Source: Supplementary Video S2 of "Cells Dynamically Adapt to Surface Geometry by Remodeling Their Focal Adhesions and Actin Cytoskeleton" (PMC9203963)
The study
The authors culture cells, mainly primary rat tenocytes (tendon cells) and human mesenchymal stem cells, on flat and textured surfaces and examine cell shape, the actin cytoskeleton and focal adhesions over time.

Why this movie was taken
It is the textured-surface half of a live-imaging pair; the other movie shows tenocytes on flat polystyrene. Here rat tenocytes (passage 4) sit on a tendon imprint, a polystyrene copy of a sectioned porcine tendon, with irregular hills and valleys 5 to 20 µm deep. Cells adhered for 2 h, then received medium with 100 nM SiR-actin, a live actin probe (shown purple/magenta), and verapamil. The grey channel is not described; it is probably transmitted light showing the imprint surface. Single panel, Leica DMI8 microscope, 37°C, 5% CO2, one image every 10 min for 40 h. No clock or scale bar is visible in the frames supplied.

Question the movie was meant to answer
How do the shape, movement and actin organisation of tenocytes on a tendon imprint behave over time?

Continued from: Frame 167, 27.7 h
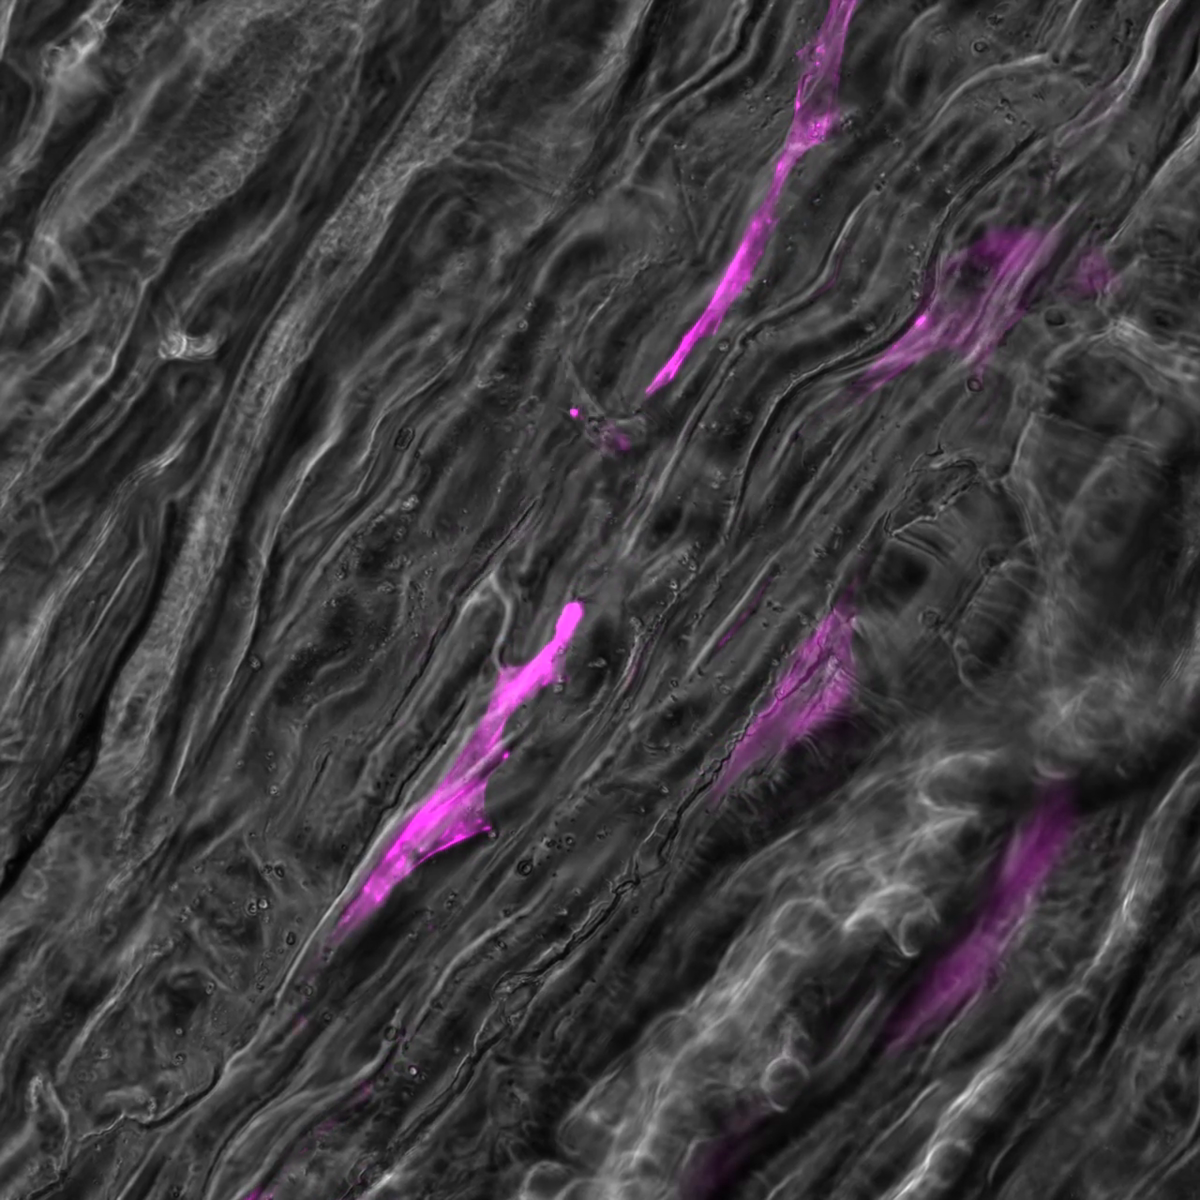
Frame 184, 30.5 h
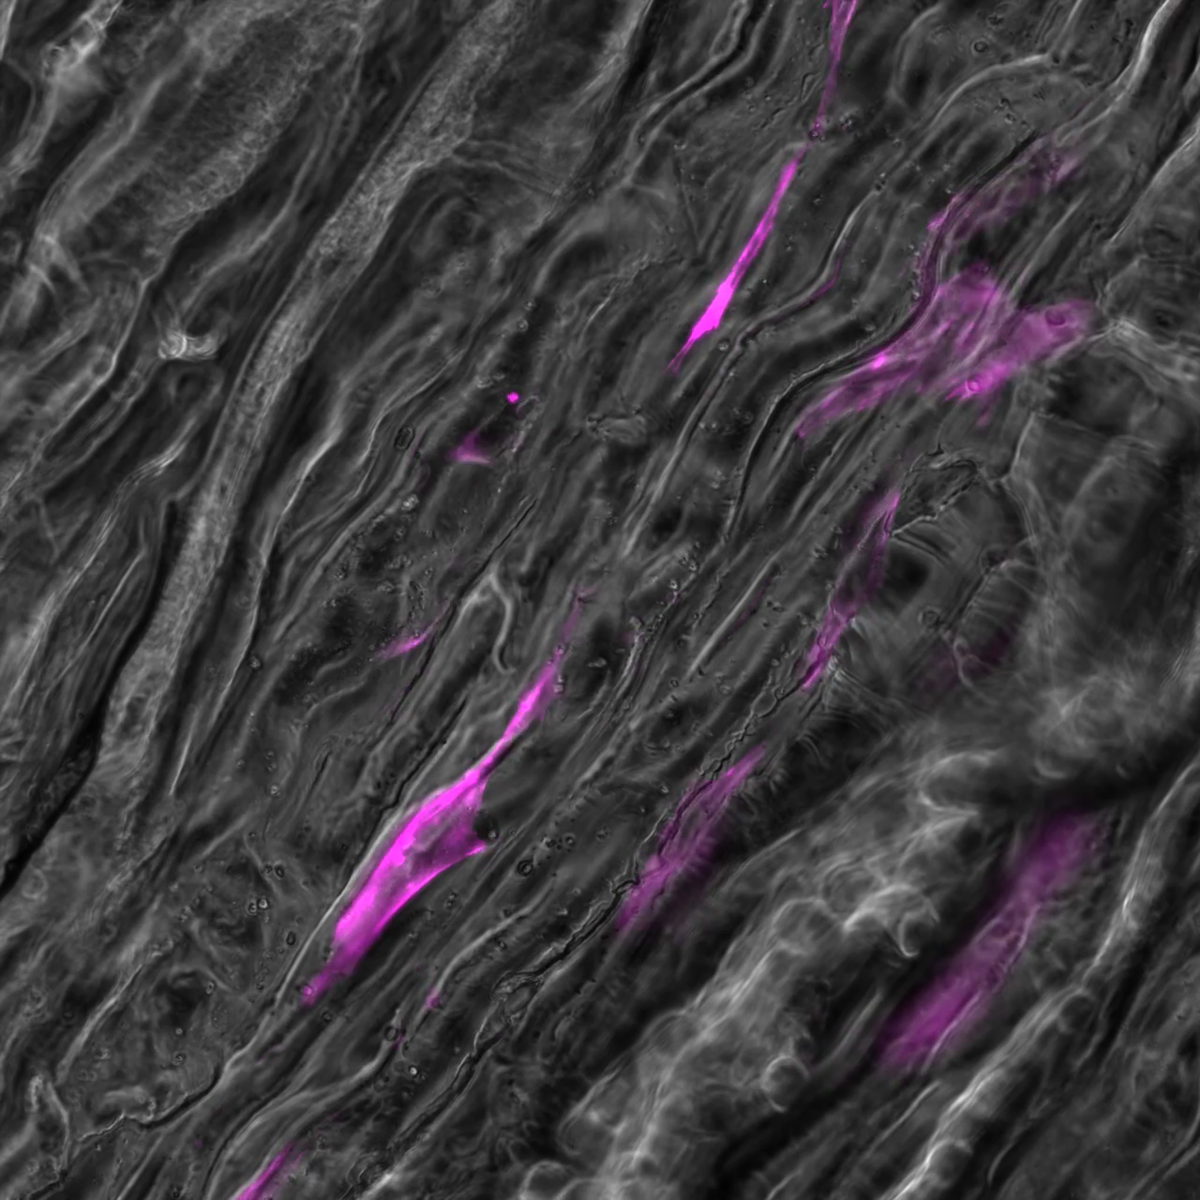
The upper daughter of the lower-edge pair divides again, and the crease aligns the outcome. It rounds from a spread sheet into a bright ball by 28.0 h, furrows by 28.5 h, and by 28.7 h two dim, spread bodies lie along the crease, their bright points facing each other. They move apart, the upper becoming a thin spindle and the lower spreading along the relief. The cell can be followed without a gap from its own birth, so about 11 h separates the furrows of 17.5 and 28.5 h, unusually short for fibroblasts.

The lower sister absorbs its rear knob, then from 30.0 h sends a faint process back up the groove while its front creeps downward. Its concave flank prong sharpens again, probably contraction against a lateral anchor. The upper sister thins and separates from the actin above it by 30.0 h, through rear release or because two cells had overlapped end to end.

The lower-left migrant's two probable daughters stay faint but alive. Each crawls and changes shape, the bead-bearing one repeatedly sending out a short lamella, so guidance is weak in cells that have spread this little, or their dim edges hide a larger outline. The central fan now probably includes an overlapping neighbour.

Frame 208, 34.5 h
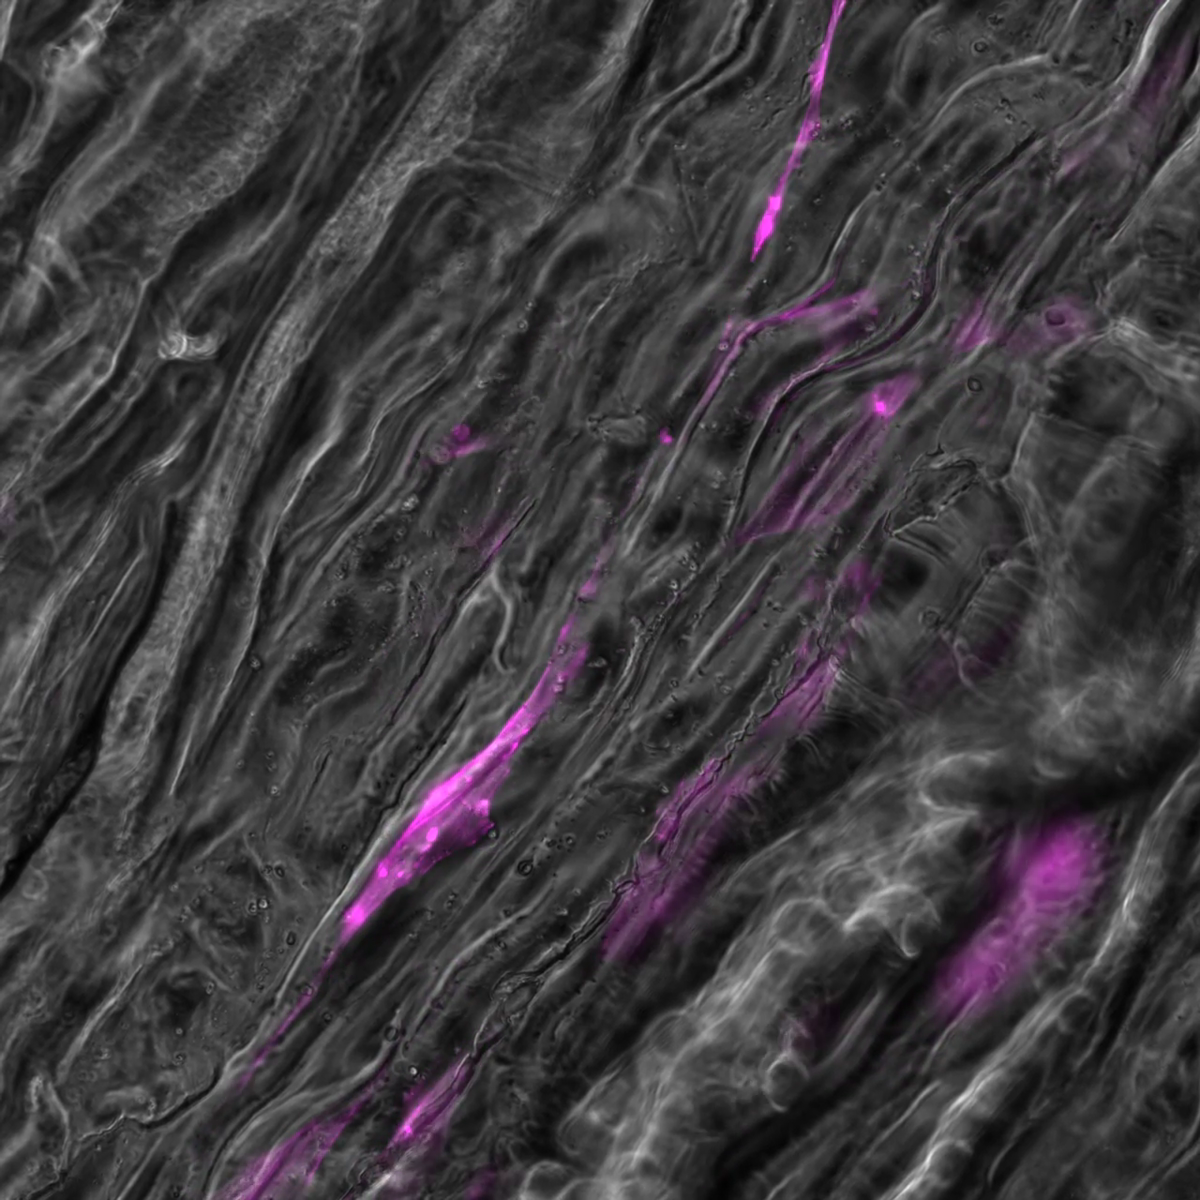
A tenocyte in the central fan rounds up, divides and rebuilds an aligned cytoskeleton within about 90 min. It contracts into a bright ball with a dim interior at 33.0–33.3 h, fitting a stiff mitotic actin cortex. It is two-lobed by 33.5 h, bright actin bridges the halves at 33.8 h, and from 34.0 h two bodies part along the ridges with bright points facing each other, probably the ends left by the cut. By 34.5 h the lower daughter is a sheet with parallel streaks along the relief. The upper one moves up-ridge and fades into patches over ground its mother had covered, partly out of focus. Retraction fibres are known to guide daughters back into the mother's footprint [PMC7614879], though none is resolved here. A separate thin cell emerges from the fan by 32.5 h and bends with a curved ridge, supporting my overlap reading.

The upper sister reaches down the relief by 31.2 h, then mostly withdraws upward and again joins the actin above it. The lower sister stays put while its flank prong blunts and thin processes lengthen along the groove at both ends, perhaps pulling against each other.

The upper crease daughter spreads irregularly, then shifts back toward its presumed sister. The blurred cell shortens, and more cells enter at the lower edge along the ridges.

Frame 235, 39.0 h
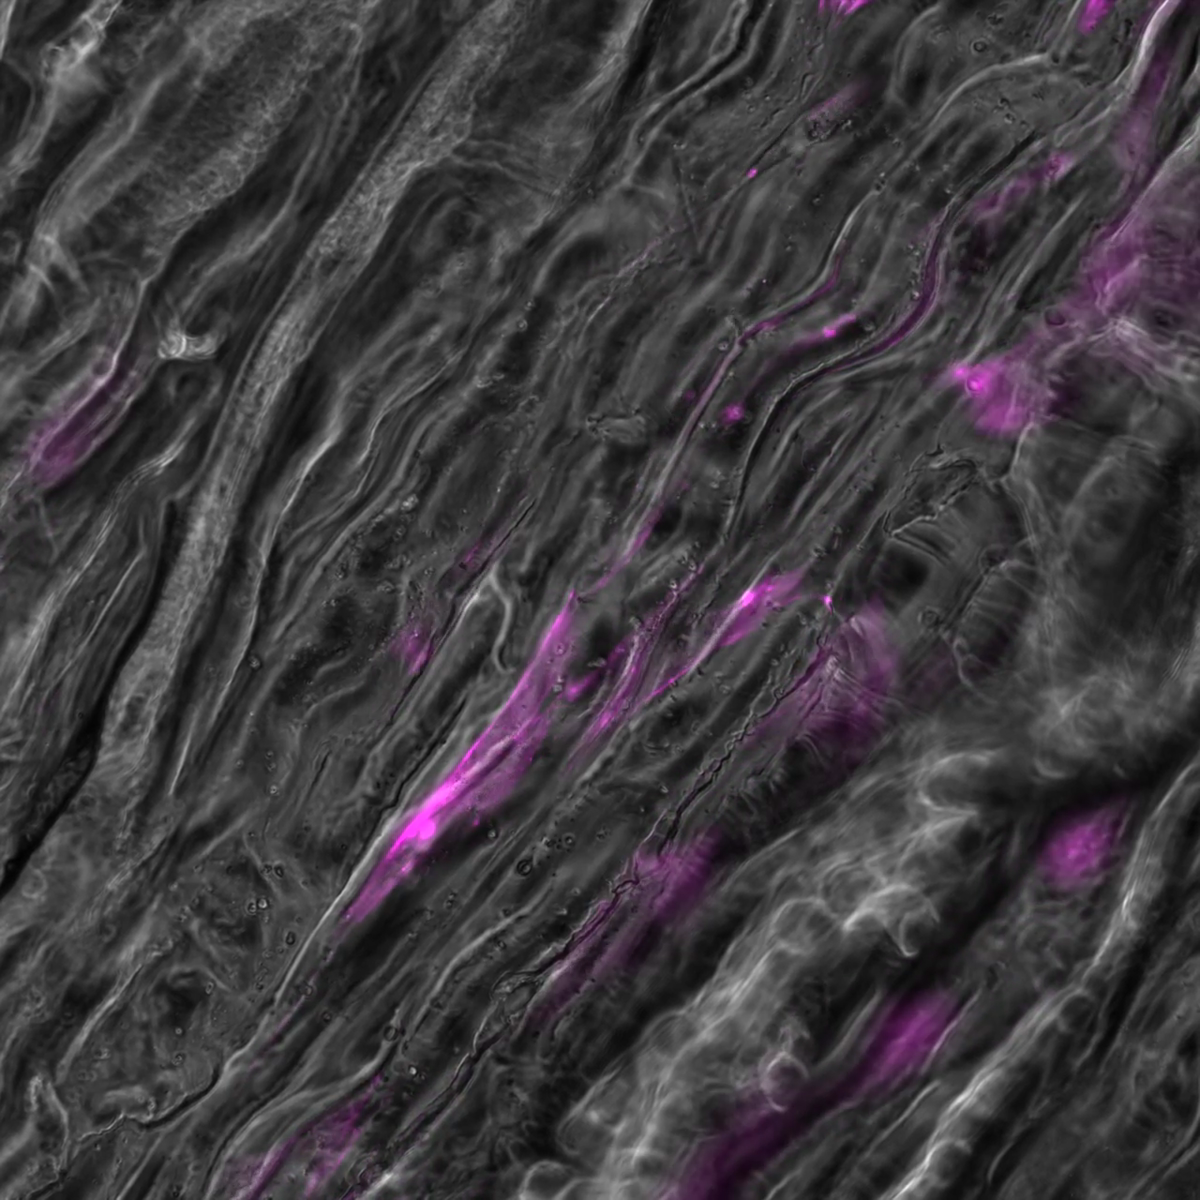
The blurred tenocyte probably divides, with its trough beside the tall ridge setting the axis on which its daughters part. It draws in from a long spindle to a bright ball by 35.5 h, is elongated again by 36.5 h, and by 37.0 h two bodies lie apart along the trough. The upper one briefly rounds to a bright spot at 37.2 h before respreading. The lower one later extends toward, or overlaps, a cell entering from the lower edge; defocus hides any link.

The down-ridge daughter from the central fan travels as a sheet trailing a bright, actin-rich rear point until 36.7 h. It then collapses onto strong cables by 37.5 h and narrows to a spindle with strands along the grooves, probably actomyosin contraction between aligned anchors.

The lower sister absorbs its flank prong and pulls in its lower process while its upper part widens, streaks still axial. The upper sister retracts its long tail by 36.0 h and largely leaves view. The crease pair separates further, the upper member fanning across the relief, so alignment stays a bias. A newcomer on the far-left ridges aligns too, and a broad cell enters from the right edge late in the interval.

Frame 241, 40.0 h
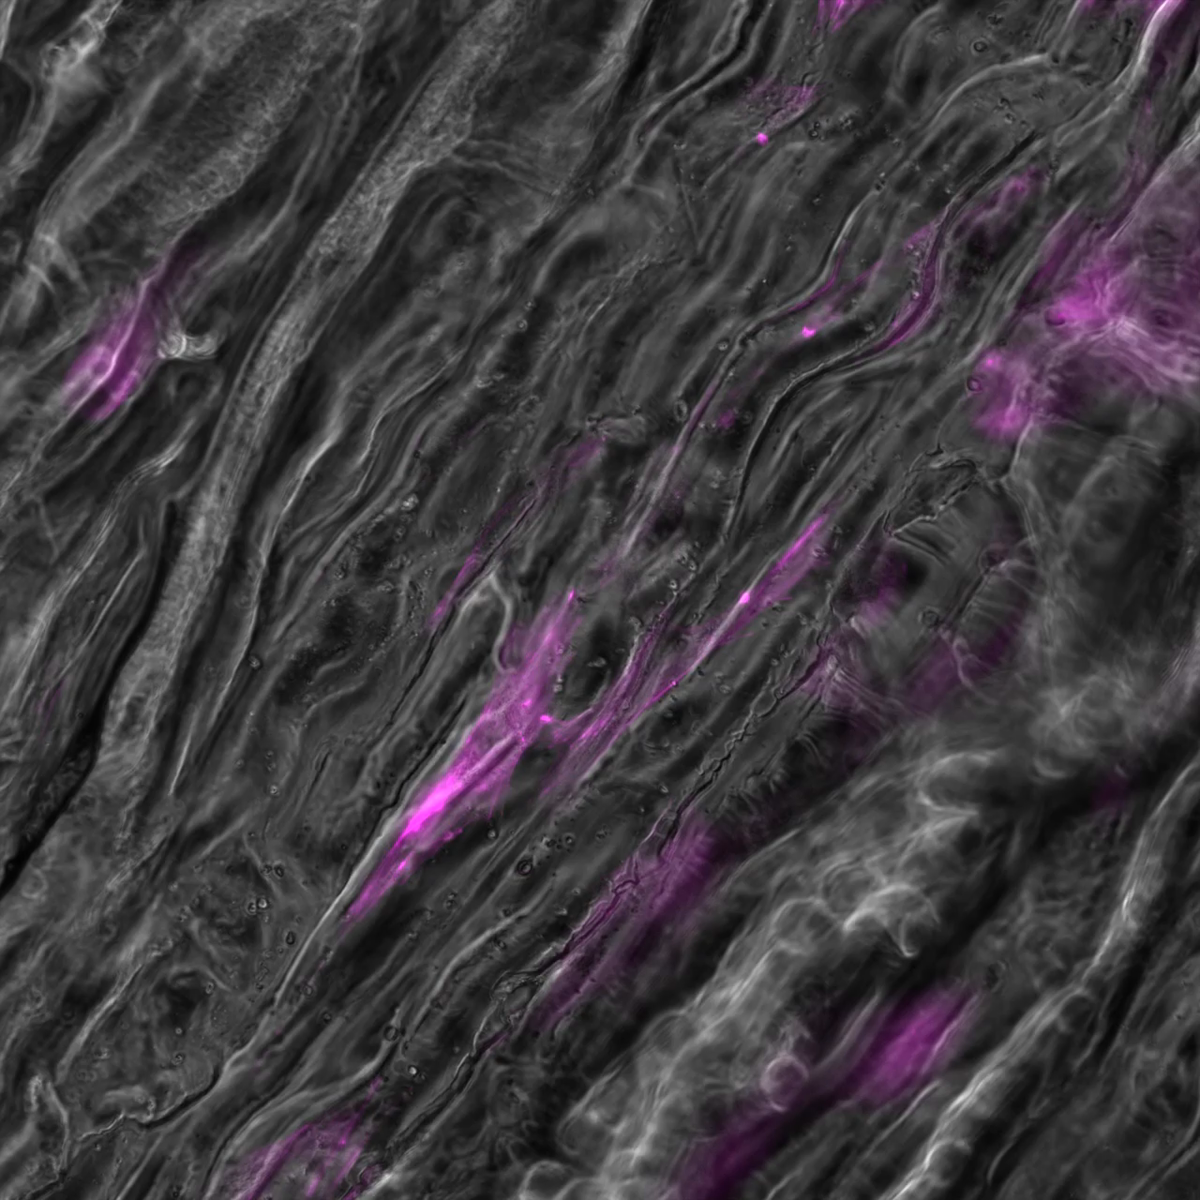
The cell at the top of the crease, the upper crease daughter, gives one of the movie's clearest signs of division. It rounds from a spread sheet into a bright ball by 39.2 h, then carries an intense actin band between two lobes at 39.5 h, as expected of a cytokinetic ring. The body shrinks and dims by 39.8 h, and by 40.0 h faint, spread patches lie around the pit, probably respreading daughters, though their boundaries are unclear. The cell stays recognisable from its own birth, so furrows at 17.5, 28.5 and 39.5 h make two successive cycles of about 11 h. Its sister from 28.5 h has not divided, so the pace is not shared even by siblings.

Elsewhere guidance continues: the far-left newcomer advances up its ridges, the down-ridge cell lengthens into a spindle, and a faint cell stretches along its groove. Against it, the lower sister widens and arches across to its neighbour, and actin-bright cells at the right edge spread broadly over rougher ground. The relief still biases shape at 40 h, while cell contact and disordered relief may pull against it.

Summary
Tenocytes grip this stiff copy of tendon relief and probably pull against it with actomyosin. SiR-actin shows no cells at 0 h; by 5 h labelled cells are mostly spindles along the ridges. They then move by a repeated cycle: a front advances along a groove, the rear stays pinned and thins, then lets go (7.2, 7.8, 23.2 and 26.8 h). The relief sets an axis but not a direction, since cells reverse along the same ridges (about 10 and 20.8 h). Oblique extensions and flank lobes form too, but most are withdrawn. Cells also round up and reappear as pairs, with furrows or separation near 17.5, 18.5, 26.5, 28.5, 34.0, 37.0 and 39.5 h. Two of these (26.3 and 39.5 h) show bright actin across the middle, as in a cytokinetic ring. Most pairs part along the relief and regain aligned shapes within hours; the small, dim pair of 26.5 h does so least. By 40 h more cells occupy the field, through division and entry from outside, and most still lie along the ridges, although neighbours touch and some spread across them.

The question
Shape and movement follow the relief. From 4 to 20 h elongated cell outlines lie a median of 7–8° from the local ridge direction, and their shared alignment is about 0.87 on a scale where 1 is parallel. In the companion movie on flat polystyrene it is 0.3–0.4 over the same hours. Elongation differs less (median length-to-width about 3.0 against 2.5), so the relief mainly orients cells that are already able to polarise. With one field of each, and different crowding, this supports an effect of texture but does not measure its size. Alignment is dynamic, being lost at rounding or broad spreading and later regained. Actin organisation is answered less well. Streaks run along the cell axis at 20.8 and 25.5 h, and processes bend with curved ridges, but defocus, overlap and probe loading prevent measuring filament amount. Adhesions are unlabelled, and probes of this natural-product kind can alter actin dynamics [PMC12684325].

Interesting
First, one lineage divides near 17.5, 28.5 and 39.5 h, two cycles of about 11 h, while a sister from 28.5 h and the lower sister born near 18.5 h do not divide by 40 h. Such different paces suggest a rapidly cycling subpopulation. Confidence is moderate; a nuclear label and lineage tracking would test it.

Second, actin traces outlast the cell that left them, and the central cell returned to its traces on the curved ridge at 18–19 h. In mitotic cells, retraction fibres preserve a memory of interphase shape and guide respreading [PMC7614879]; here a cell with no visible division may have used the same anchors. Confidence is low to moderate; label membrane and integrins, then cut the fibres by laser during rounding.

Third, an actin-rich body pinched from the central cell, stayed tethered, was abandoned by about 18.0 h, and was pushed aside by a passing cell near 23.0 h before it vanished. Tenocytes may shed cytoplasm when contraction outpaces release. I am fairly confident that it separated, but less so of its content or fate. Membrane and DNA dyes, with and without mild myosin inhibition, would show whether it is an anucleate fragment produced by contraction.

